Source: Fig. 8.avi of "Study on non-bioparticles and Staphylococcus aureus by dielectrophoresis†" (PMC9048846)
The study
The authors build a glass chip with radial-interdigital aluminium microelectrodes and test how beads and bacteria in a drop of liquid respond to a non-uniform AC electric field (dielectrophoresis) at different frequencies.

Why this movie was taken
It films mixture Sam-C, live Staphylococcus aureus (about 1 µm) with 1 µm polystyrene beads, ZnO beads and silica beads, suspended in deionised water. The signal is 8 V peak-to-peak; the figure shows 10 kHz, 70 kHz, 1 MHz and 40 MHz, and a printed label gives the frequency. Imaging is upright light microscopy without fluorescence; the labelled frame is in transmission mode, where metal strips (60 µm wide by design) should look dark and the gaps bright. "AC" is printed across one gap. The paper's figure also has reflection views; whether the movie includes them is unsure. Recording was at 10 frames per second; playback speed and elapsed time are not stated. No scale bar is visible in the frames seen.

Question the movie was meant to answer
Where do the particles and bacteria go relative to the electrodes and gaps, and does this change with frequency?

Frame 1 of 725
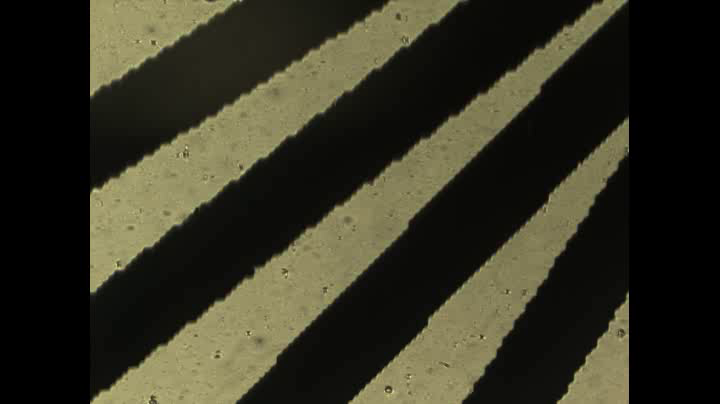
The system is a drop of deionised water holding live *Staphylococcus aureus* with polystyrene, ZnO and silica beads over fanned-out aluminium electrodes. *S. aureus* has no flagella, so without a field its cells only jostle by Brownian motion, drift with the liquid and settle. Each cell has a charged, ion-rich wall, a thin insulating membrane and a conducting cytoplasm. An AC field polarises these layers, and where the field is uneven a cell is pulled toward strong field, typically electrode edges, if it polarises more than the water, or pushed away if less. Frequency matters because charge in the wall and around beads responds at lower frequencies, while at higher ones the field passes the membrane and reaches the cytoplasm. At low frequencies the field can also stir the water itself, carrying everything along. The experiment asks whether cells and beads change places as frequency changes.

For now the suspension looks unsorted: fine specks and a few larger grains or clumps, some at other depths, lie scattered across the gaps, with no chains and no continuous band along the edges. No frequency label is visible, so this is probably before the field acts, though one frame cannot prove it. Cells cannot be told from similar-sized beads, and anything over the opaque metal is hidden.

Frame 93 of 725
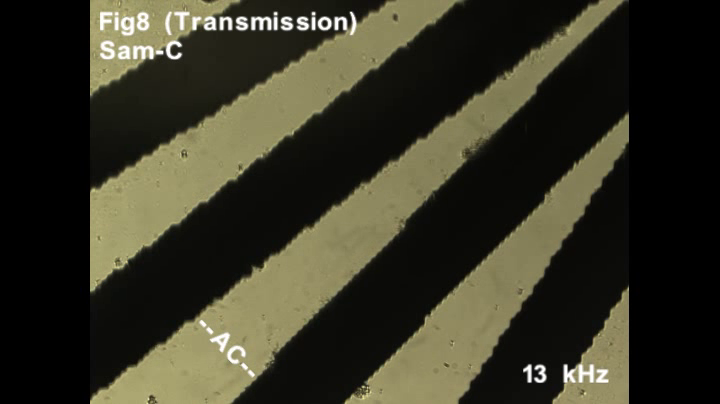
With the signal at 13 kHz, the suspension is no longer evenly spread. Fine particles leave the gaps over the first ten or so frames, as the label appears, then collect more gradually into ragged clumps at a few places on both electrode edges of the AC-marked gap, mainly where it narrows and the field should be strongest. On the lower edge, two small clumps near the tip give way to one larger clump farther toward the wide end, which spreads and gathers as it grows, so capture is patchy and loosely held.

This fits positive dielectrophoresis: in deionised water, mobile charge around *S. aureus* walls and bead surfaces can make them polarise more than the liquid, and neighbouring induced dipoles then attract. Field strength alone would not favour a site farther from the narrow tip, so flow along the edge probably shifts material too. Faint, defocused haze in mid-gap suggests the liquid is also circulating, probably by AC electro-osmosis, which could carry particles over the metal, out of sight. The clearing is progressive and the electrodes stay in place, so it is not a cut, though refocusing might exaggerate it. Several larger grains stay put, probably stuck to the glass. Which clumps contain bacteria cannot be told.

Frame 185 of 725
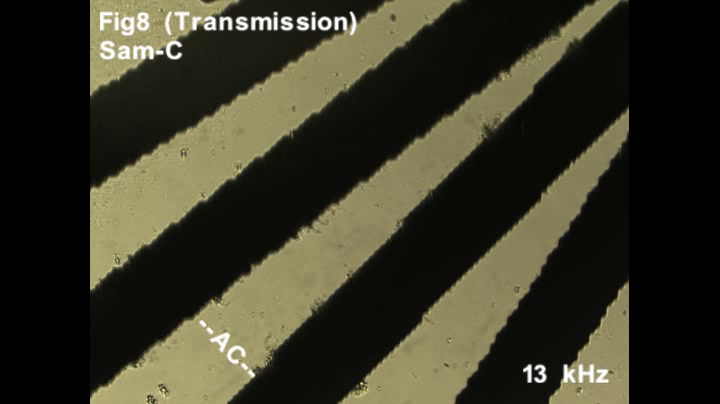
Still at 13 kHz, the marked gap keeps capturing particles, and capture now extends beyond its narrow part. Ragged tufts thicken or appear along both electrode edges toward the wide end, and late in the interval another appears near the narrow tip. The adjacent gaps collect far less, consistent with the main field lying across the AC-marked gap.

The largest clump moves back along its edge toward the narrower end within the first few frames, then stays there without detaching. Tapering should strengthen the field that way, so positive dielectrophoresis could draw it along. But the return only reverses its latest shift toward the wide end, which suggests that flow beside the electrode also pushes it to and fro. Smaller clusters come and go, so attachment remains reversible. The tufted form suggests that polarised cells and beads attract one another, with each captured particle helping hold the next.

Soft haze persists in mid-gap, so some material probably still circulates above the glass. Nothing yet shows *S. aureus* separating from the beads: the tufts may mix both.

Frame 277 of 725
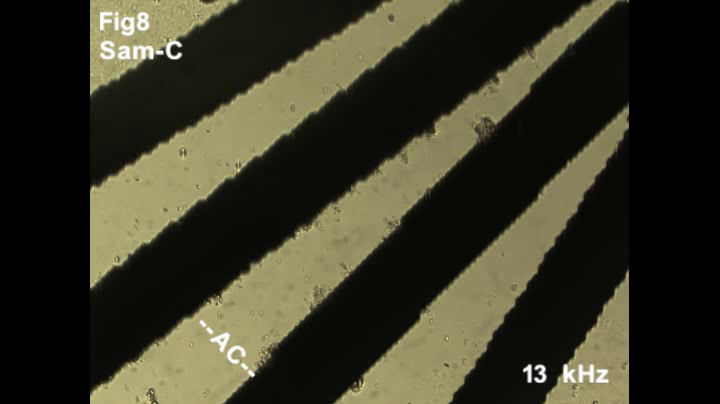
The suspension keeps consolidating at 13 kHz, mostly by rearranging captured material. The largest clump stays anchored where the gap narrows, ending its earlier slide. Midway it briefly becomes broad, dark and blurred, then compact, then rebuilds into a grainier mass. The tuft near the narrow tip vanishes at about the same time, so an aggregate may have moved down and merged, but the transfer itself is not resolved. Blurring followed by sharp grains suggests material lifted and dropped back through the focal plane, though refocusing could contribute.

Later, tufts along both edges spread, some reaching into the gap as loose fringes, as expected if polarised cells and beads attract one another. More specks also become distinct across the marked gap and the wide end of its neighbour: they may be settling or being carried back by flow, so capture remains incomplete. With the frequency label unchanged, none of this shows a frequency response, and *S. aureus* cannot be distinguished from the beads.

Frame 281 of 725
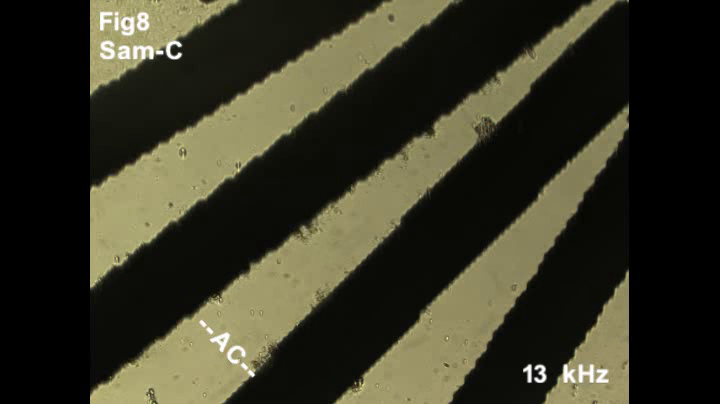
Over these few frames the loosely held clusters turn over quickly at an unchanged 13 kHz, while the largest clump keeps its place where the marked gap narrows. Along the lower edge toward the wide end, two smaller tufts shrink back toward the metal and a small cluster between them disappears. On the opposite edge, one tuft near mid-gap becomes feathery and reaches farther into the gap, while a neighbour nearer the narrow end is lost.

The retreating tufts probably slide over the opaque electrode, as AC electro-osmotic flow near an edge can carry particles there, though break-up or lifting out of focus is also possible. The feathery fringe fits attraction between polarised particles. Fine specks in the adjacent upper gap change position while nearby grains stay fixed, so the suspended material, not the chip, is moving. This suggests a shifting balance between trapping and flow, without visible sorting of *S. aureus* from beads.

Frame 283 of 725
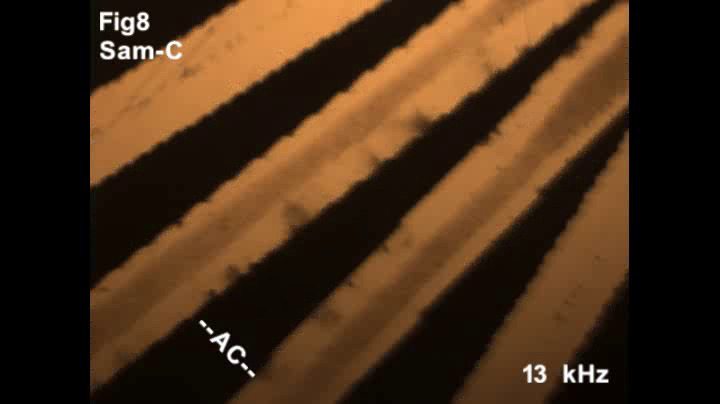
The view switches to reflection at an unchanged 13 kHz, so the gaps going dark is not a particle response, but it shows where much of the missing suspension probably went. A broad, light-scattering band of cells and beads probably runs along the middle of each of the two electrodes flanking the AC-marked gap. The outer electrodes carry only scattered specks and faint streaks. The bands probably built up earlier, hidden over the opaque metal; in the authors' companion reflection films of other mixtures, similar bands can be watched growing along the electrodes at 2–20 kHz.

This supports the circulating flow suspected earlier: AC electro-osmosis, in which the field drags ions at the electrode surface, sweeps liquid inward from the edges and leaves particles where opposing streams meet. Negative dielectrophoresis could also gather particles there, because the field is weakest over mid-electrode. Dark clumps also extend from the marked gap's edges onto the metal, matching tufts seen on the gap's upper edge just before the switch, so two collection sites coexist. *S. aureus* still cannot be told from beads in either.

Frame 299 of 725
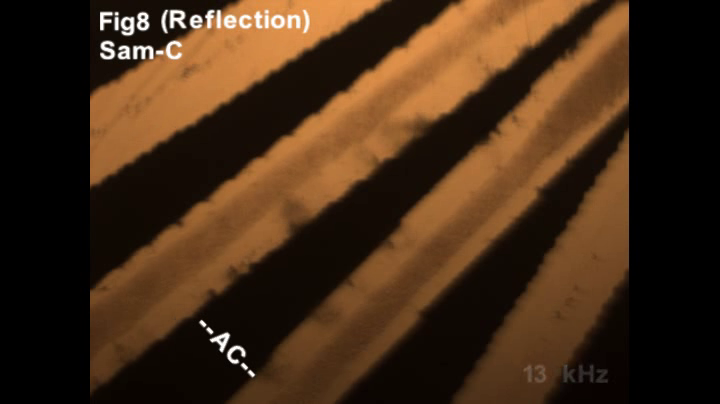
At 13 kHz the two collection sites persist, and some captured material now seems to pass between them. A clump on the upper edge of the marked gap, facing the largest clump that is now hidden in the dark gap, loses its compact form and trails a soft haze inward over the metal toward the mid-electrode band. AC electro-osmosis would do this, with surface flow pulling loose cells and beads off the edge while dielectrophoresis holds the rest, although a clump tilting or lifting out of focus could look similar. On the facing electrode, a small cluster just inside the edge fades while a speck remains at the edge itself.

Both bands hold their position, and specks on the outer electrodes stay fixed, so those are probably stuck. Band texture grows grainier, as a particle deposit would, but image sharpening after the cut prevents a clear test of motion. The frequency label fades without the bands dispersing, so no frequency response is visible yet, nor any sorting of *S. aureus* from beads.

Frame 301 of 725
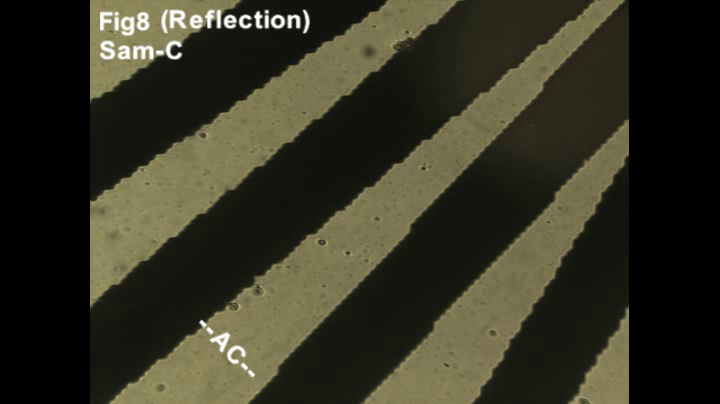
The suspension is back to a largely unsorted state, but this is a cut to a new run, not a release of trapped particles. Between one frame and the next, the electrode layout shifts and the gaps turn bright, so the view is transmission again despite the lingering "Reflection" label. Even a sudden loss of the field would leave aggregates to drift and disperse gradually.

Fine specks, which could be *S. aureus* or similar-sized beads, lie across all the gaps, including the marked one, without the tufts seen along its edges at 13 kHz. Some are sharp and others blurred, so the suspension occupies several depths. With no frequency shown, the field is probably not yet acting. A clump on the edge of the upper adjacent gap and a few grains near the marked gap's upper edge are already present, so they should not later be counted as new capture. Any deposit over the metal is hidden, and whether the drop was replaced or remixed is unknown.

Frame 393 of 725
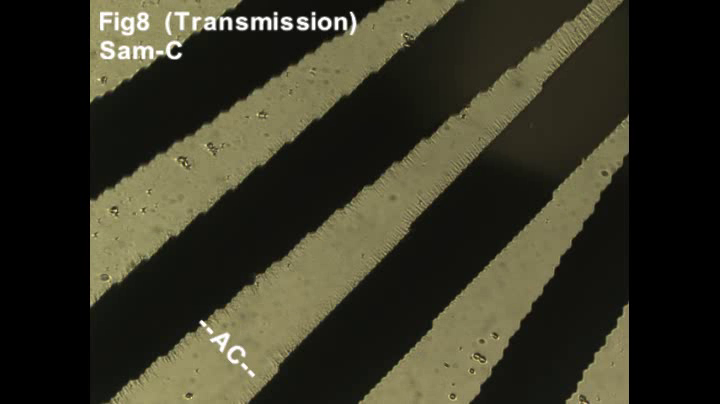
At 70 kHz the fine particles assemble into a regular fringe of pearl chains along both edges of the marked gap, instead of the patchy tufts seen at 13 kHz. The gap clears of specks early, and striations appear first at the narrow tip, where the field should be strongest and chains now nearly or fully span the gap. Fringes then spread toward the wide end and lengthen gradually. Chains lie across the gap, as expected for positive dielectrophoresis with polarised particles linking end to end along the field. Weaker electro-osmosis at this frequency probably lets such order survive. In the authors' companion film of live cells alone, the same fringe forms at 70 kHz, so beads are not needed to make it.

Larger grains behave differently. Several gather above the forming chains at the narrow tip, cluster, slide toward the wider part and leave the marked gap; soon afterwards a similar cluster appears in the lower adjacent gap. Other grains settle in the upper one. Flow above the glass or negative dielectrophoresis could drive this outward passage, though the crossing over the metal is hidden. *S. aureus* is a likely chain former, but 1 µm beads would look alike. The label disappears while chains persist, so the field is probably still on.

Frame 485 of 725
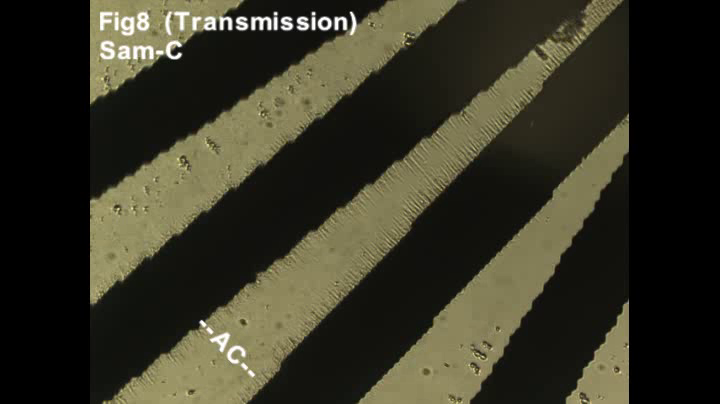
The fine particles keep building pearl chains, so the field almost certainly remains on even though no frequency label is visible. Chains lengthen gradually from both edges of the marked gap, and in its narrower half opposing chains now meet or nearly meet. Toward the wide end, where the field should be weaker, they remain a short fringe. This order, with chains attached to the metal, fits positive dielectrophoresis plus dipole attraction, supplied by material still drifting in.

Midway, larger, blurred grains again reach the narrow tip, where they quickly become dark bars lying across the gap and then an irregular mass. Their blur suggests they sit above the chains, carried by flow or drawn by the stronger field. Other coarse grains stay in the adjacent gaps, so the coarse material is not confined to one field strength. The bars show that these grains also polarise and link along the field. Whether *S. aureus* forms the fine chains remains unresolved.

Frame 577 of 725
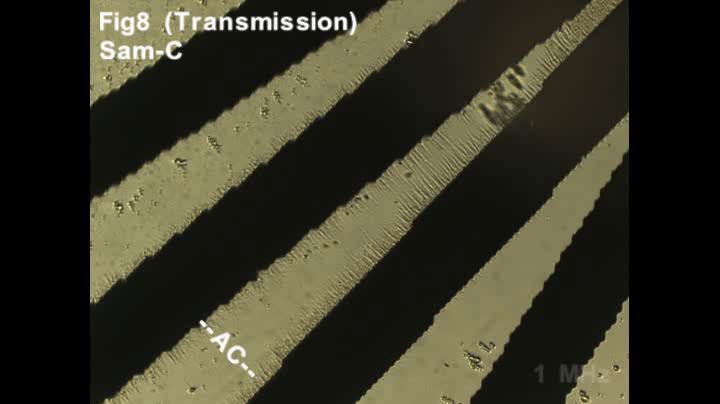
The fine chains keep their hold while the coarse aggregate above them proves mobile. The aggregate leaves the narrow tip quickly and breaks into short bars as it moves toward the wider part. Its leading part then reaches the lower electrode edge and is lost from view, while soft patches cross the lower adjacent gap and a dark bar shows briefly at that gap's edge, so some material probably passes outward over the metal. The remaining bars back up slightly, gain grains, then hover and creep wideward again. Bars stay across the gap, so their grains remain polarised along the field. Moving away from the presumably strongest field argues against simple positive dielectrophoresis. Flow above the glass, or negative dielectrophoresis holding them off the surface, fits better, and their blur supports a higher position.

Underneath, the chains remain ordered, nearly spanning the narrow half, and a short fringe becomes clearer along the adjacent upper gap's edge nearest the marked gap. A few grains appear in the marked gap late, probably carried in or settling.

A 1 MHz label is only now fading in, so neither the movement nor this outward loss can be attributed to it. *S. aureus* may be in the chains, but remains indistinguishable from similar-sized beads.

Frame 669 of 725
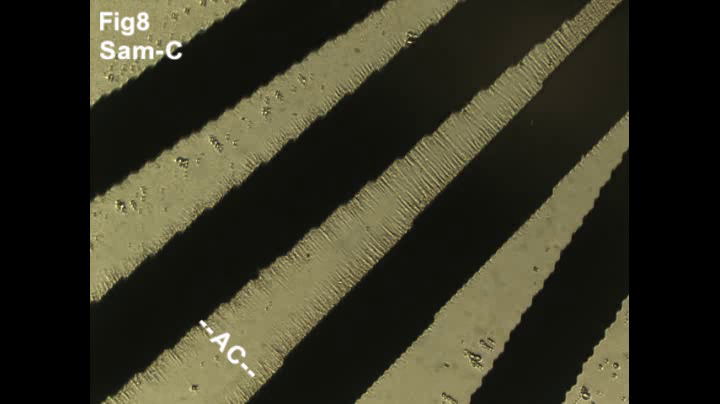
At 1 MHz the coarse and fine material separate more clearly. The coarse aggregate breaks up and leaves the marked gap quickly as the label appears, leaving a few grains that soon go too. A blurred aggregate then appears in the lower adjacent gap and, after that one clears, another in the outer gap beyond; a fainter blur shows briefly in the upper adjacent gap. These are probably pieces driven outward above the metal, though the crossings are hidden. Coarse grains also left the marked gap before the 1 MHz label, so exit itself is not specific to this frequency; what is new is that the gap then stays largely clear of them. Negative dielectrophoresis would repel them from the strong field, and electro-osmosis should be weak at 1 MHz in deionised water, but residual flow remains possible.

The fine chains hold throughout and look fuller in the narrow half, while fringes grow on the adjacent-gap edges nearest the marked gap, so these particles still undergo positive dielectrophoresis. *S. aureus* is a good candidate, because a 1 MHz field starts to reach its conducting cytoplasm. In a more conductive medium at 2 MHz, *E. coli* was captured at electrode edges while 1 µm polystyrene beads were repelled (PMC6175930), but beads cannot be excluded here.

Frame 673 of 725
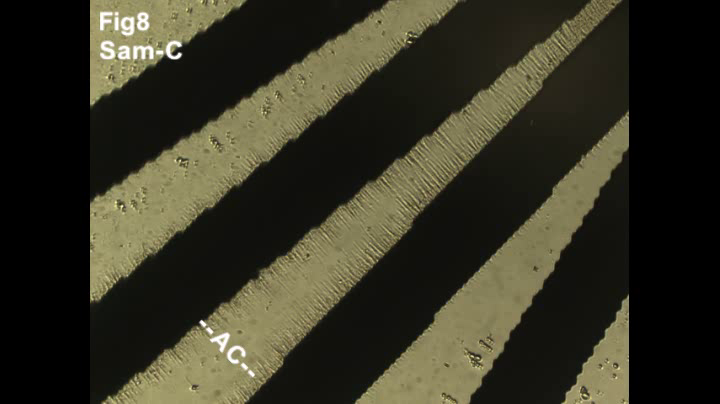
The trapped fine particles hold their arrangement over these few frames. Pearl chains still line both edges of the marked gap and nearly or fully bridge its narrow half, and the shorter fringes on the near edges of the adjacent gaps persist. Positive dielectrophoresis and dipole attraction therefore probably still act, but no frequency label is visible to show whether the signal is still 1 MHz.

Many fine specks become distinct at once in the upper adjacent gap, and a few soft ones in the wide part of the marked gap, while larger grains stay in place. A change this abrupt is more likely an image refresh or a splice than a release from the chains, which would spread gradually from the edges. Some *S. aureus* or similar-sized beads therefore probably remain uncaptured where the field is weaker, and the gaps may have looked emptier earlier than they were. The specks' identity remains unresolved.

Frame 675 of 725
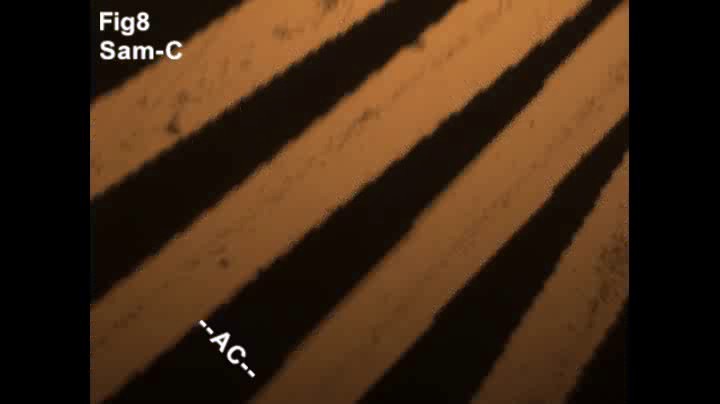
The trapped particles have probably not moved. The electrode outlines and the old edge clump of the upper adjacent gap match the previous frame, so the view has switched to reflection in what is probably the same run, and the chains are lost in the now-dark gaps.

The metal is informative. The two electrodes flanking the marked gap carry only a thin, broken line of specks along their middles, not the broad bands seen at 13 kHz. This fits weaker electro-osmotic sweeping, although the image is coarse just after the cut and could hide faint deposits. The line may be left from lower frequencies, or hold particles that negative dielectrophoresis pushes toward the weaker field over mid-electrode.

The outer electrodes carry darker clumps, including a dense patch on the one beyond the lower adjacent gap. This supports coarse material being driven outward across the metal, but when these clumps arrived is unknown. No frequency label is visible, and *S. aureus* cannot be identified.

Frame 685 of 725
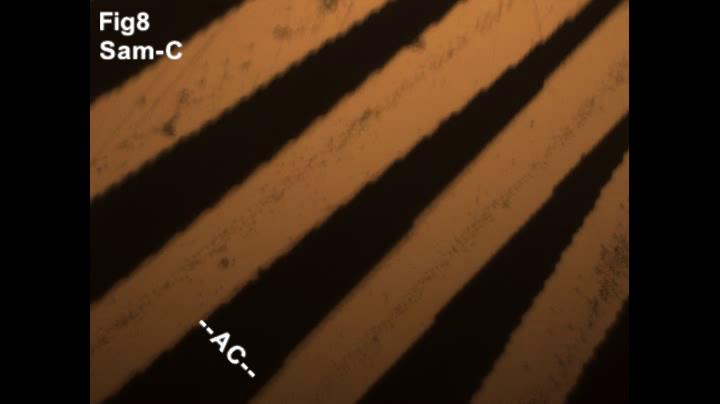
The captured material probably holds its positions. What changes is how much of it can be resolved, since the image sharpens after the cut, mostly in one step at the end. Each electrode flanking the marked gap now shows a nearly continuous, grainy mid-line band of fine particles, so my "thin, broken line" understated the deposit. The band still looks sparser than at 13 kHz, consistent with weaker electro-osmotic sweeping, but it may be a remnant of lower frequencies. Negative dielectrophoresis toward the weaker field over mid-electrode remains possible.

The dark patch beyond the lower adjacent gap resolves into many grains, supporting a particle aggregate rather than altered metal. On the opposite outer electrode, the clump near the edge appears slightly displaced toward the wide end, with a thin trail to a neighbouring cluster. It may be creeping while loosely linked, but the shift coincides with the sharpening. No frequency is shown, and *S. aureus* remains indistinguishable from the beads.

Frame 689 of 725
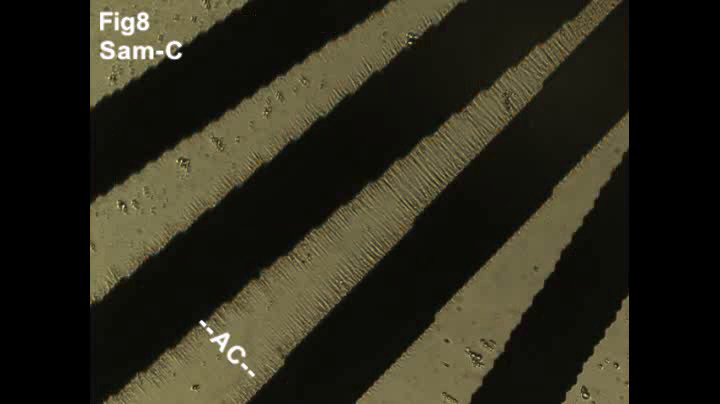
The pearl chains have kept their place on the electrode edges. With the view back in transmission and the same electrode outlines and edge clump present, they line the marked gap again and bridge most of its narrower half. They leave an open centre only toward the wide end, where the field should be weaker. Fringes also line the near edges of the adjacent gaps, longer in the upper one. This supports the same run and continued positive dielectrophoresis with dipole attraction, but the abrupt return is a cut, not new assembly.

Coarse clusters lie mostly away from these fringes, in the upper adjacent gap and the wide part of the lower one, fitting sorting toward weaker field. However, a sharp cluster sits among the chains in the narrow half of the marked gap, so the outward clearing at 1 MHz was incomplete or did not last. It may have settled there or been carried in. No frequency is shown, so 40 MHz cannot be inferred, and *S. aureus* remains unidentified within the chains.

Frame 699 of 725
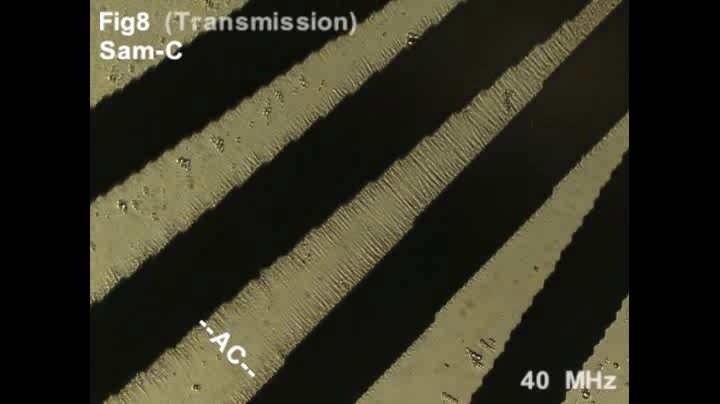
The fine particles stay trapped as pearl chains as a 40 MHz label fades in. The fringes on both edges of the marked gap, and on the near edges of its neighbours, keep their places and spacing. The arrangement predates the label, so the moment of any frequency change is not shown.

This is the strongest hint yet that the chains are largely *S. aureus*. Dipole attraction can chain particles of either type, but a hold on the electrode edges implies positive dielectrophoresis. At 40 MHz, charge around polystyrene or silica beads should no longer keep up, leaving them less polarisable than water and repelled. The field now passes the bacterial membrane and polarises the ion-rich cytoplasm, which can still attract cells. The authors' companion films agree: live cells alone keep their chains under 10 and 40 MHz labels, whereas dead cells lose theirs soon after 10 MHz is shown, probably because leaky membranes have let the cytoplasm's ions escape. Adhesion after earlier capture remains possible, and identity here is inferred.

The coarse clusters stay mainly in the adjacent gaps, as repelled beads might. Those in the lower one already lay across the gap earlier in the run and stay that way. The cluster among the marked gap's chains remains an exception, perhaps stuck.

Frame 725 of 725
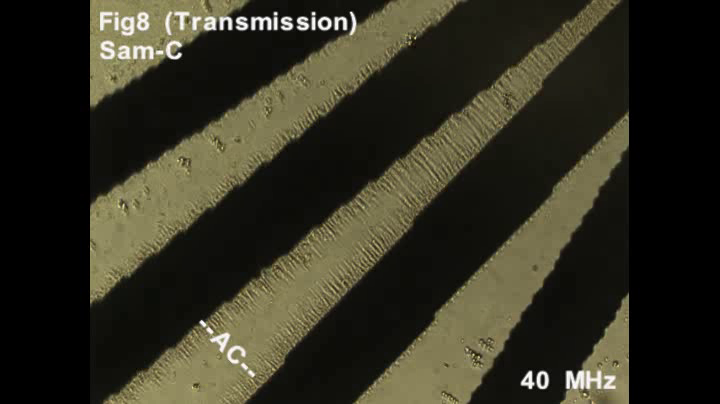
The fine particles stay held at the electrode edges at 40 MHz, but they regroup. Even striations in the marked gap coarsen into fewer, thicker bundles, about a fifth more widely spaced, and a clear centre now reaches farther into its narrower part. On the lower adjacent gap's near edge, the short fringe remains a row of dots that becomes denser against the metal. Chains are probably merging sideways and packing closer to the electrodes, with little new supply from the gaps, although image softening exaggerates this. A weakening pull is also possible, since *S. aureus* cytoplasm starts to lag at tens of MHz and leads may deliver less voltage. In the authors' film of live cells alone, the bridged stretch also retreats toward the narrow tip under 40 MHz, so bacteria by themselves can behave this way.

The coarse clusters stay in the adjacent gaps. They shift grains slightly but keep lying across the lower gap, as they did before the 40 MHz label. This suggests that the field still polarises them and links their grains, even if it repels them from strong field, although stuck grains would also keep their orientation.

The movie ends with fine particles at the edges and most visible coarse clusters in weaker-field gaps. Positive dielectrophoresis of *S. aureus* fits, but the cells remain unidentified.

